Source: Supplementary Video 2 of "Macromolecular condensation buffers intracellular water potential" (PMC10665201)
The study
The authors change temperature and osmotic strength around cells and protein solutions, and ask how this affects water availability and the behaviour of proteins in cells.

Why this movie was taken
It follows one cell at high time resolution through an osmotic challenge. A living human U2OS cell on fibronectin-coated glass transiently expresses FusLC–GFP, the N-terminal disordered low-complexity region of FUS fused to GFP. Left: a single spinning-disk confocal plane, GFP signal shown in a red-to-white false-colour scale (brighter means more signal), 140 ms between frames. Right: a plot drawn over time of the nuclear granulosity index, computed automatically as s.d. divided by mean of the high-pass-filtered signal inside the nucleus. Grey bar: before treatment; green bar and red line at 0 s: warm medium with sucrose is added (+67 mOsm per litre). The printed clock runs from -14.00 to 79.52 s. Scale bar 10 µm.

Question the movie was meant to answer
Does the distribution of FusLC–GFP change after external osmolarity is raised and, if so, how, where and over what time?

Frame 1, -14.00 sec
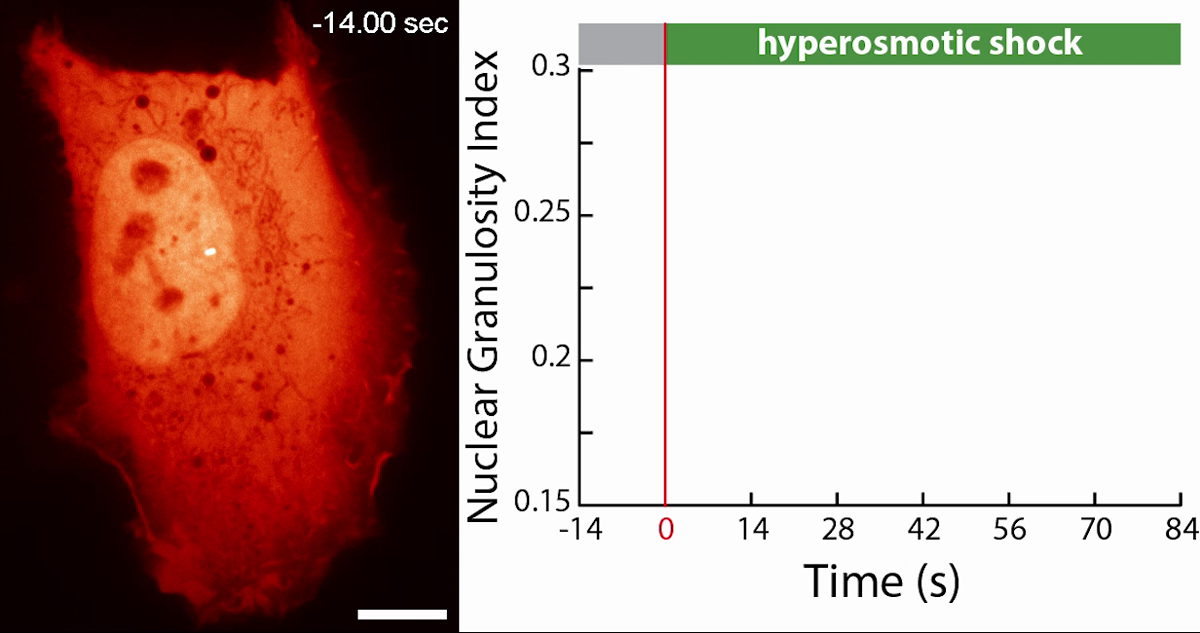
This U2OS cell is at rest in its normal medium, with FusLC–GFP almost entirely dispersed. The FUS low-complexity region is a disordered, tyrosine-rich chain whose weak, multivalent self-contacts compete with contacts to water. In other work it condenses when concentration, temperature or solvent conditions favour self-association. The fusion lacks FUS's C-terminal nuclear localization signal, so it probably reaches the nucleus largely by slow passage through the pores, yet the nucleoplasm is brighter than the cytoplasm, perhaps because it is retained there or because organelles take up cytoplasmic volume.

The protein fills the nucleoplasm fairly evenly but is depleted from several large bodies, most likely nucleoli. In the cytoplasm it outlines round vesicles or lipid droplets and thread-like organelles, probably mitochondria, that exclude it; the edges look dim partly because the cell is thin there. One compact, very bright nuclear focus already exists, either a condensate or an aggregate, so the nucleus is not perfectly uniform before treatment.

Sucrose will draw water out through the plasma membrane, concentrating proteins and ions and lowering water availability. The experiment asks whether this modest challenge shifts FusLC from dispersed to condensed, and how quickly. The granulosity trace has yet to begin.

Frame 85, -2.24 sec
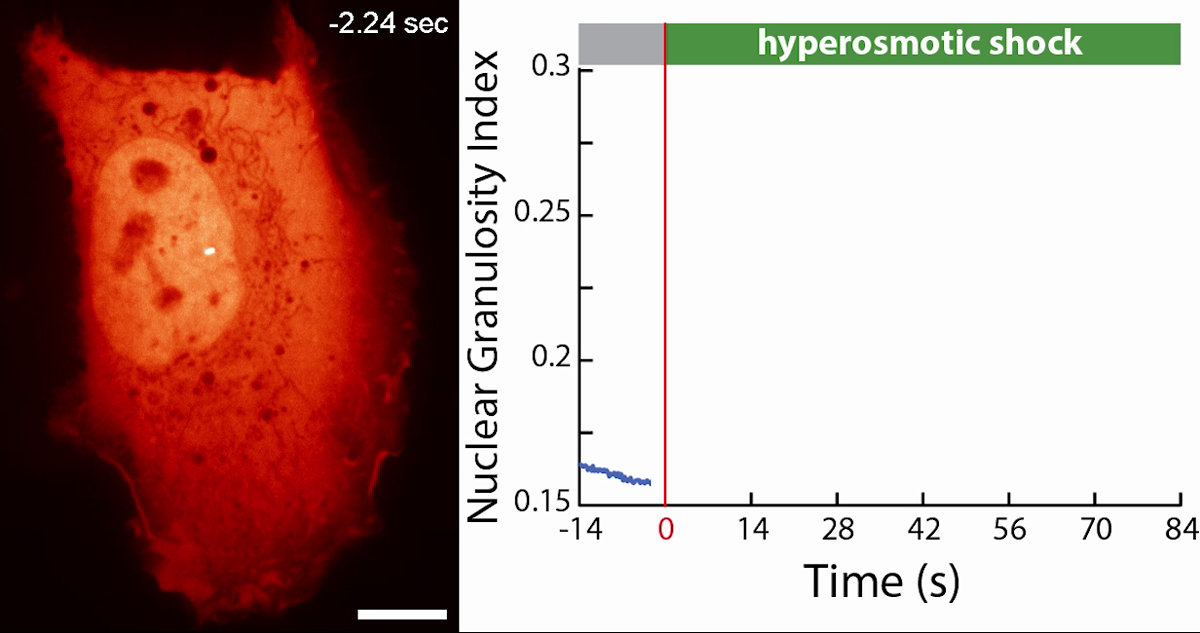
FusLC stays dispersed through the end of the baseline, so at normal osmolarity the nucleoplasm shows no sign of spontaneous condensation on this timescale. No new foci appear around the nucleoli or in the cytoplasm, and the single bright nuclear focus stays put without visible growth. That focus apparently does not seed others, whether it is a stable condensate or an aggregate.

The granulosity index sinks slightly, from about 0.164 to 0.158, the opposite direction from condensation. The signal also dims by roughly 7% in nucleus and cytoplasm alike, probably through photobleaching. Uniform bleaching should largely cancel in an s.d./mean ratio, so the drift may reflect the bright focus losing relative contrast or a small focus shift.

The cell remains active: some FusLC-excluding vesicles near the nucleus move a micrometre or so, probably by motor transport, while the cell outline and nuclear shape hold steady. There is no shrinkage yet, as expected before sucrose arrives.

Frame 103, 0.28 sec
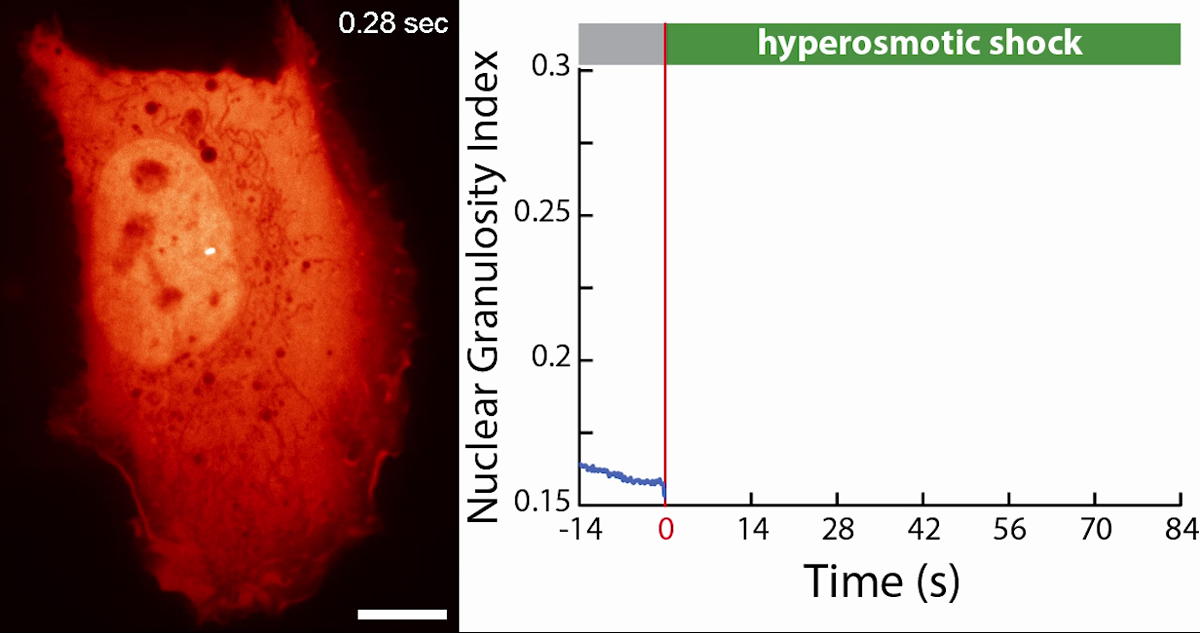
FusLC is still dispersed as the sucrose medium reaches the cell. The nucleoplasm shows no new foci, the single bright focus is unchanged, and the outlines of the cell and nucleus hold steady, so there is no visible shrinkage yet. This is expected: only about a quarter of a second has passed, and the sucrose must first mix down to the cell before water leaves through the membrane and the chains become more crowded and less hydrated.

The granulosity index was level just before addition, then drops abruptly at 0 s from about 0.158 to 0.153, away from condensation. The nucleoli become slightly fainter while thread-like, FusLC-excluding organelles below the nucleus become clearer, so the addition has probably nudged the focal plane. A real loss of nuclear structure this fast seems less likely. This small step therefore should not be read as a FusLC response, and any osmotic effect has to be judged from what follows.

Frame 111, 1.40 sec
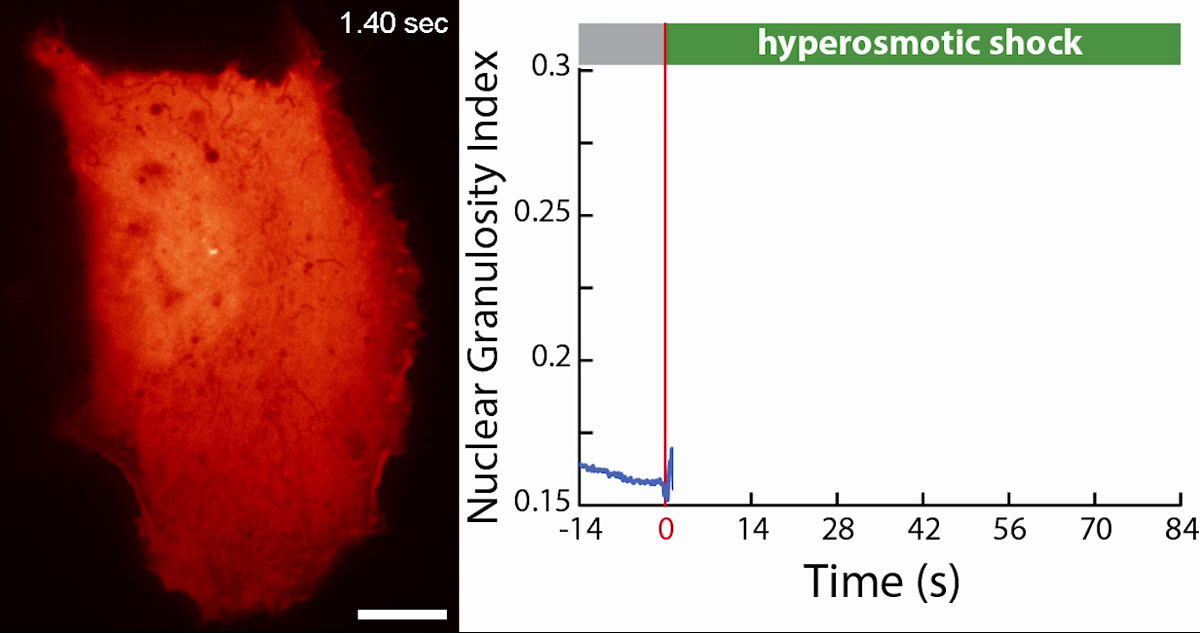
FusLC–GFP shows no clear condensation in the first 1.4 s. The protein still looks dispersed through nucleoplasm and cytoplasm, and no convincing population of new foci has formed. Sucrose is probably still mixing down to the cell, and water efflux generally takes seconds or longer to concentrate the contents appreciably.

The nucleus seems to lose its FusLC enrichment between 1.12 and 1.40 s: its rim blurs, the nucleoli fade and the old focus dims together. Leakage through the pores or dissolution of the focus is unlikely to do all this in 0.28 s. More likely, fluid addition shifted the optical section toward the cell base, where thin cytoplasm blends with the underside of the nucleus and peripheral protrusions come into view.

The granulosity index rises to about 0.170 as the nucleoli sharpen, then falls to about 0.155 as they blur. It is therefore tracking FusLC-excluding nucleoli and focus here, which supports discounting the earlier dip.

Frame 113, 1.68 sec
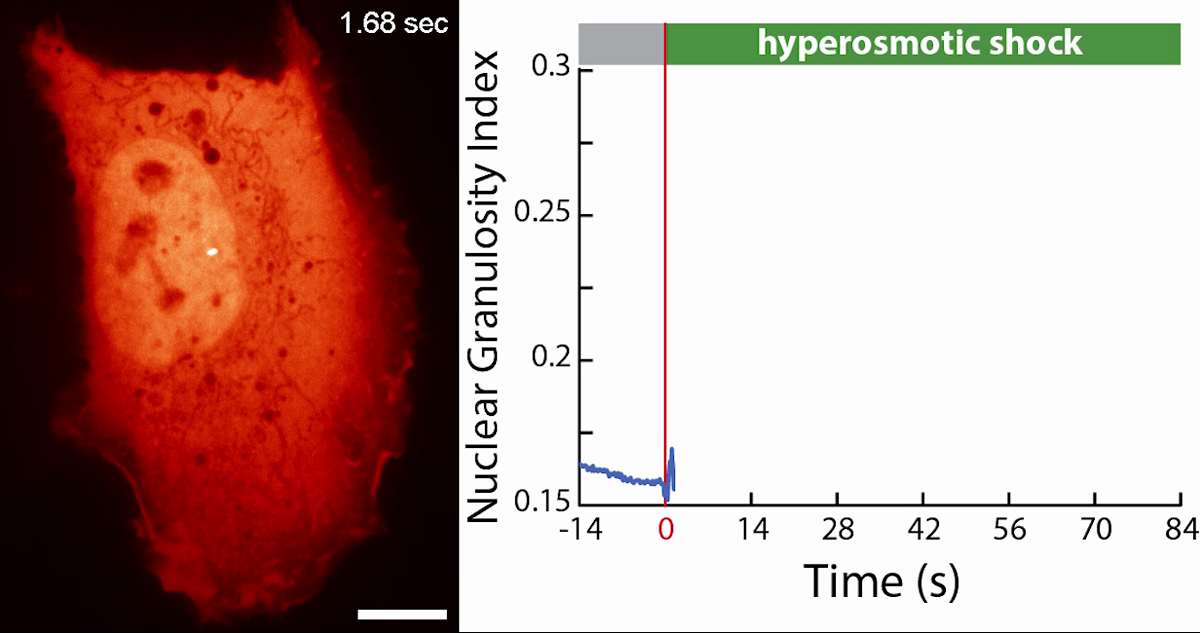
FusLC–GFP is still dispersed 1.68 s after the sucrose addition, and the nucleus had never lost its enrichment. In 0.28 s the nucleoplasm is again brighter than the cytoplasm behind a sharp rim, with the nucleoli and the old bright focus back in their former places. Protein leaving and re-entering through the pores, or a focus dissolving and re-forming at the same spot, could hardly happen that fast. The section has instead returned to mid-nucleus, which strengthens the earlier reading of a brief focal excursion.

With the nucleus in view again, the nucleoplasm between the nucleoli shows no convincing new population of foci. A faint speck beside the bright focus was already discernible at 1.40 s. The cytoplasm also remains smooth between its FusLC-excluding organelles, and the cell has not visibly shrunk. The granulosity index, near 0.155, is close to its pre-addition level. Any water loss so far has probably been too small to drive visible condensation, or condensation has begun in clusters too small to resolve.

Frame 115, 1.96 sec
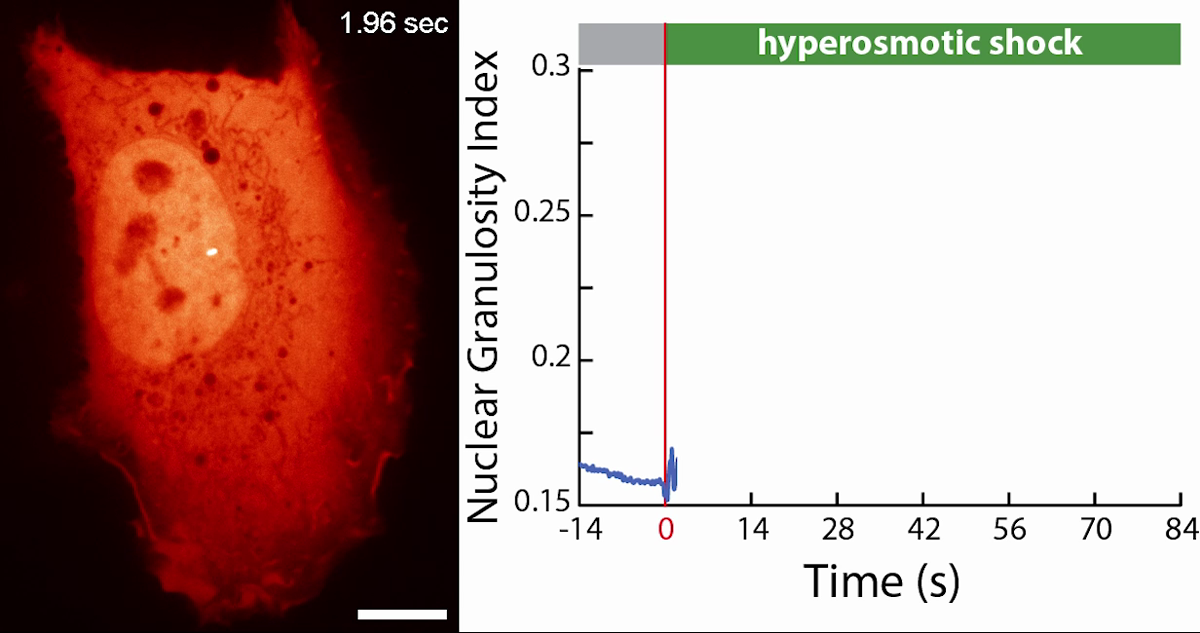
FusLC–GFP remains dispersed at 1.96 s, with no countable new foci in the nucleoplasm or cytoplasm. The bright nuclear focus keeps its size and place, and the cell and nuclear outlines have not drawn in, so water loss is still too small to see.

The granulosity index climbs from about 0.155 to 0.166, but it stays below the 0.170 peak reached during the earlier focal excursion. The nucleoli and the FusLC-excluding vesicles beside the nucleus sharpen together, and these separate compartments would hardly change at once through FusLC self-association. The section is therefore probably still settling, and sharper nucleoli account for at least part of the rise.

The nucleoplasm between the nucleoli looks perhaps slightly more mottled. That could be FusLC chains beginning to gather into clusters near the resolution limit, but it is no stronger than noise and refocusing could produce. Only a rise that persists while the nucleoli stay equally sharp would point to condensation.

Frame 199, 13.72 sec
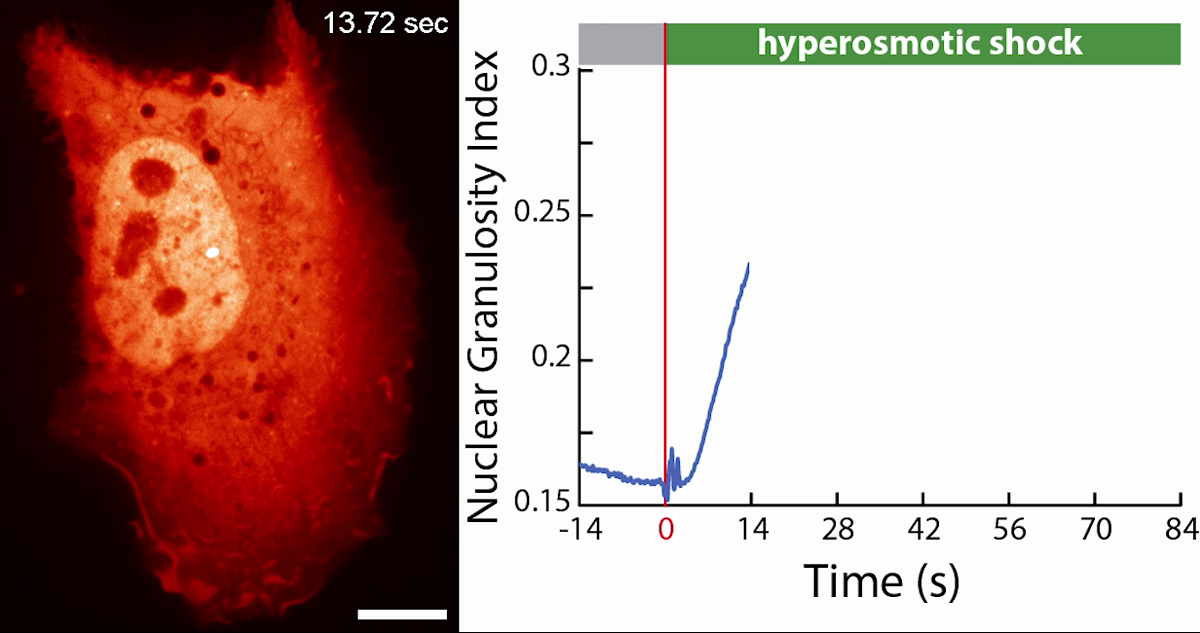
FusLC–GFP is now leaving its dispersed state: the nucleoplasm breaks up from an even haze into a fine mottle with many tiny bright specks, some beside the nucleoli, the first separable at about 7–8 s. The granulosity index settles back to about 0.158, confirming that the 1.96 s spike was transient, then turns upward at about 4 s and climbs steadily to about 0.232, slowing slightly near the end.

The lag probably covers sucrose mixing and the first water efflux; in other cells osmotic condensation can also occur within seconds (PMC7948973). The nucleoplasm brightens by about a fifth against any bleaching, consistent with water loss concentrating the protein, although nuclear area holds within about 1%; shrinkage could be mainly in height. The cytoplasm hardly brightens, so nuclear enrichment grows from about 1.5-fold to 1.8-fold. FusLC may be entering the nucleus, or a thinning cytoplasm may fill less of the optical section. Crowded, less hydrated chains would favour contacts with each other, and diffusion suffices to build small clusters in seconds.

The pre-existing focus enlarges, perhaps by recruiting FusLC, though brighter display also widens it. The nucleoli lose signal as the nucleoplasm gains it, so they probably supply much of the index's rise, but they cannot explain the new specks. The cytoplasm also gains scattered round specks, the first visible at about 5–6 s, which may be sparser condensates.

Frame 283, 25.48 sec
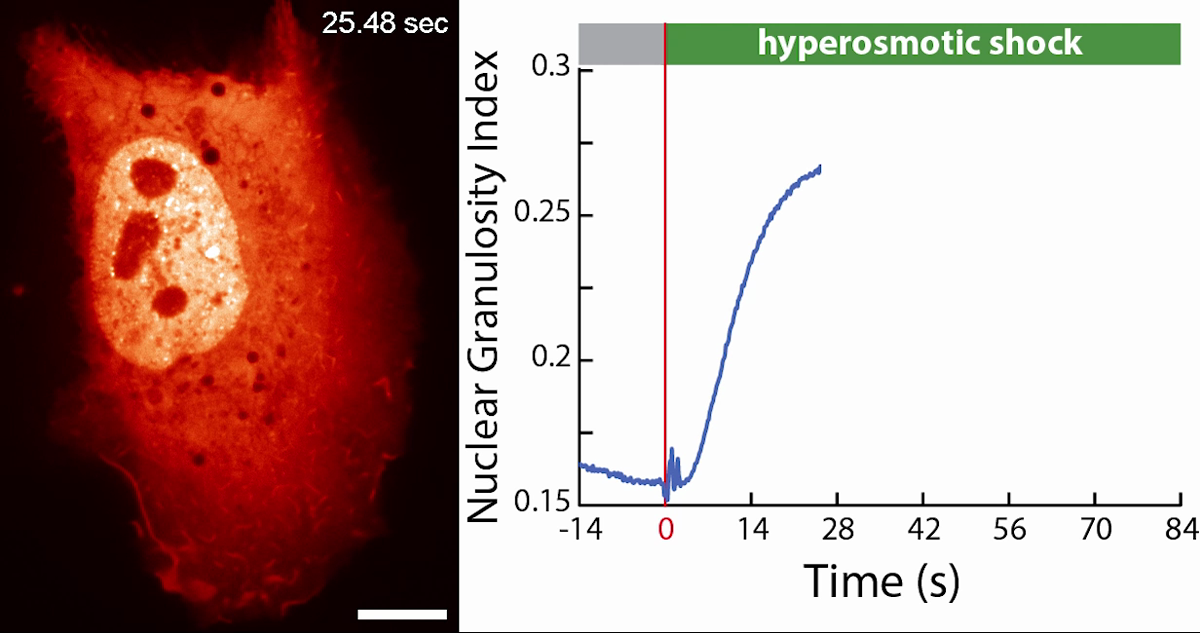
FusLC keeps moving from the dispersed pool into nuclear condensates. The fine mottle resolves into many discrete bright foci, densest on the side of the nucleus that holds the old focus, with some lining the nucleoli. Granulosity climbs from about 0.232 to 0.25 by 17–18 s, then only to about 0.266. The foci themselves slow less: their contrast against the nucleoplasm grows by more than half in this interval, so the index, which also registers the FusLC-poor nucleoli, runs ahead of them.

The slowing of the index probably means that water efflux is nearing a new osmotic balance, that condensation is relieving supersaturation, or both. The nucleoplasm between foci stays bright, so much FusLC remains dispersed.

Foci brighten largely in place, with no clear fusion. In other work chromatin restricts condensate movement and coarsening, which could keep them small and numerous here. The old focus still grows, by about a third in displayed area, but many new sites share the protein. The nuclear outline holds. In the cytoplasm the scattered specks persist to about 20 s and the brightest then dim, while short curved streaks appear toward the cell margin, perhaps surface folds left by water loss.

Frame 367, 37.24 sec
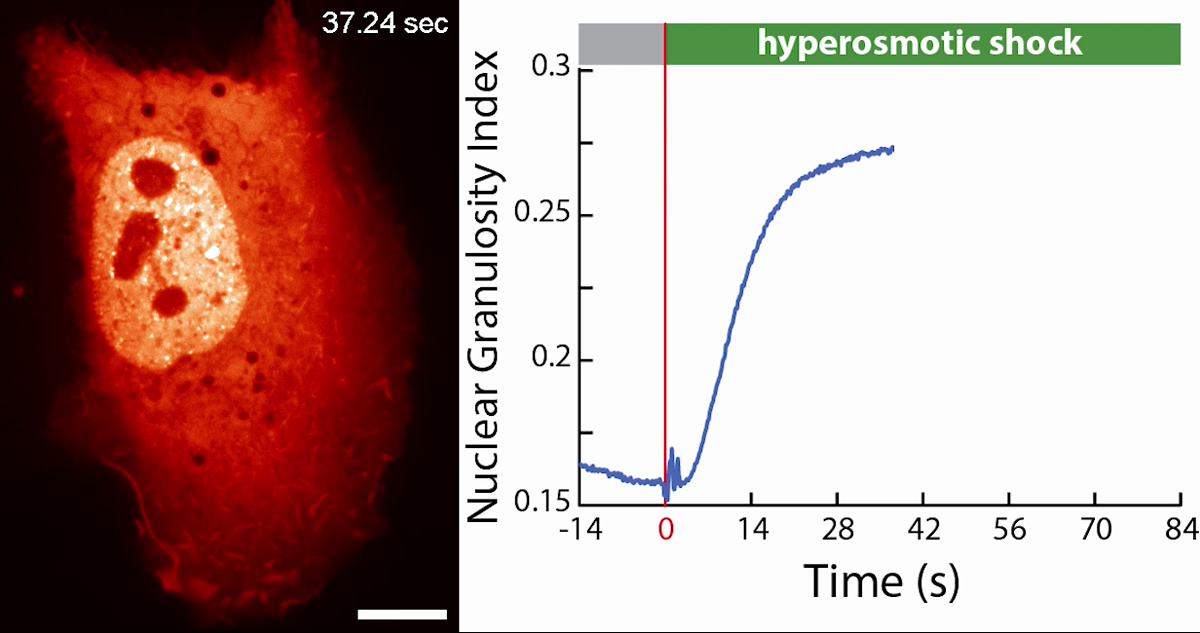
FusLC's nuclear condensates have stopped multiplying but are still gaining on their surroundings. About as many foci are resolved as 12 s earlier, in the same places on the side of the nucleus holding the old focus and along the nucleolar borders, yet their contrast against the nucleoplasm rises by about a fifth, with no convincing fusion or dissolution. Granulosity creeps only from about 0.266 to 0.273, against a gain of about 0.03 in the previous interval, so this broad measure, which the now steady nucleoli also weigh on, understates the growth of the foci.

Their persistence suggests that the osmotic change is being sustained: the cell shows no sign of regaining enough water to redisperse FusLC, and in other cells volume recovery generally takes minutes. Bright nucleoplasm between foci still holds much dispersed protein, so the supply is not exhausted. The remaining rise could be residual water loss, or foci gaining protein from their surroundings.

The old focus now holds its size. The cytoplasm dims while the nucleus holds its brightness, and its earlier round specks fade, so the visible response becomes more strongly nuclear. Those specks may have dissolved, or the thinning cytoplasm may have carried them out of the section.

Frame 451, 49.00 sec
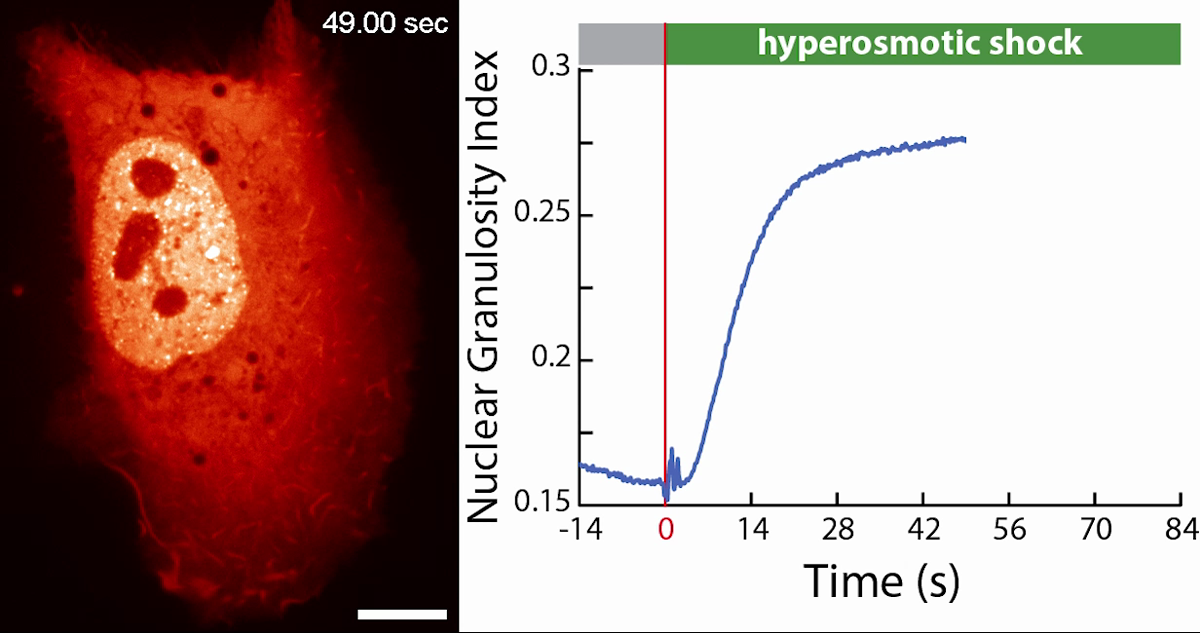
FusLC is redistributing only slowly now: the nuclear condensates persist beside a bright dispersed pool, and granulosity creeps from about 0.273 to 0.276. The foci are not quite finished, however. Almost no more of them are resolved, but those present gain about another tenth in contrast against the nucleoplasm. Most individual foci between the nucleoli and along their borders can be followed in place, with no clear fusion, dissolution or new wave of assembly. The old large focus keeps its size.

This slow gain suggests that FusLC still enters established foci faster than it leaves. A stable pattern does not mean stationary molecules, and only a test such as photobleaching recovery could separate continued exchange from gel-like arrest. Small foci sitting close together could also merge below the resolution of the movie. The lack of visible coarsening fits confinement by chromatin, slow ripening, or both; this movie cannot tell which.

The cell still shows no recovery that would redisperse the protein, and few specks remain in the cytoplasm. The fine bright threads beside the nucleus look more like surface folds or protrusions than FusLC droplets.

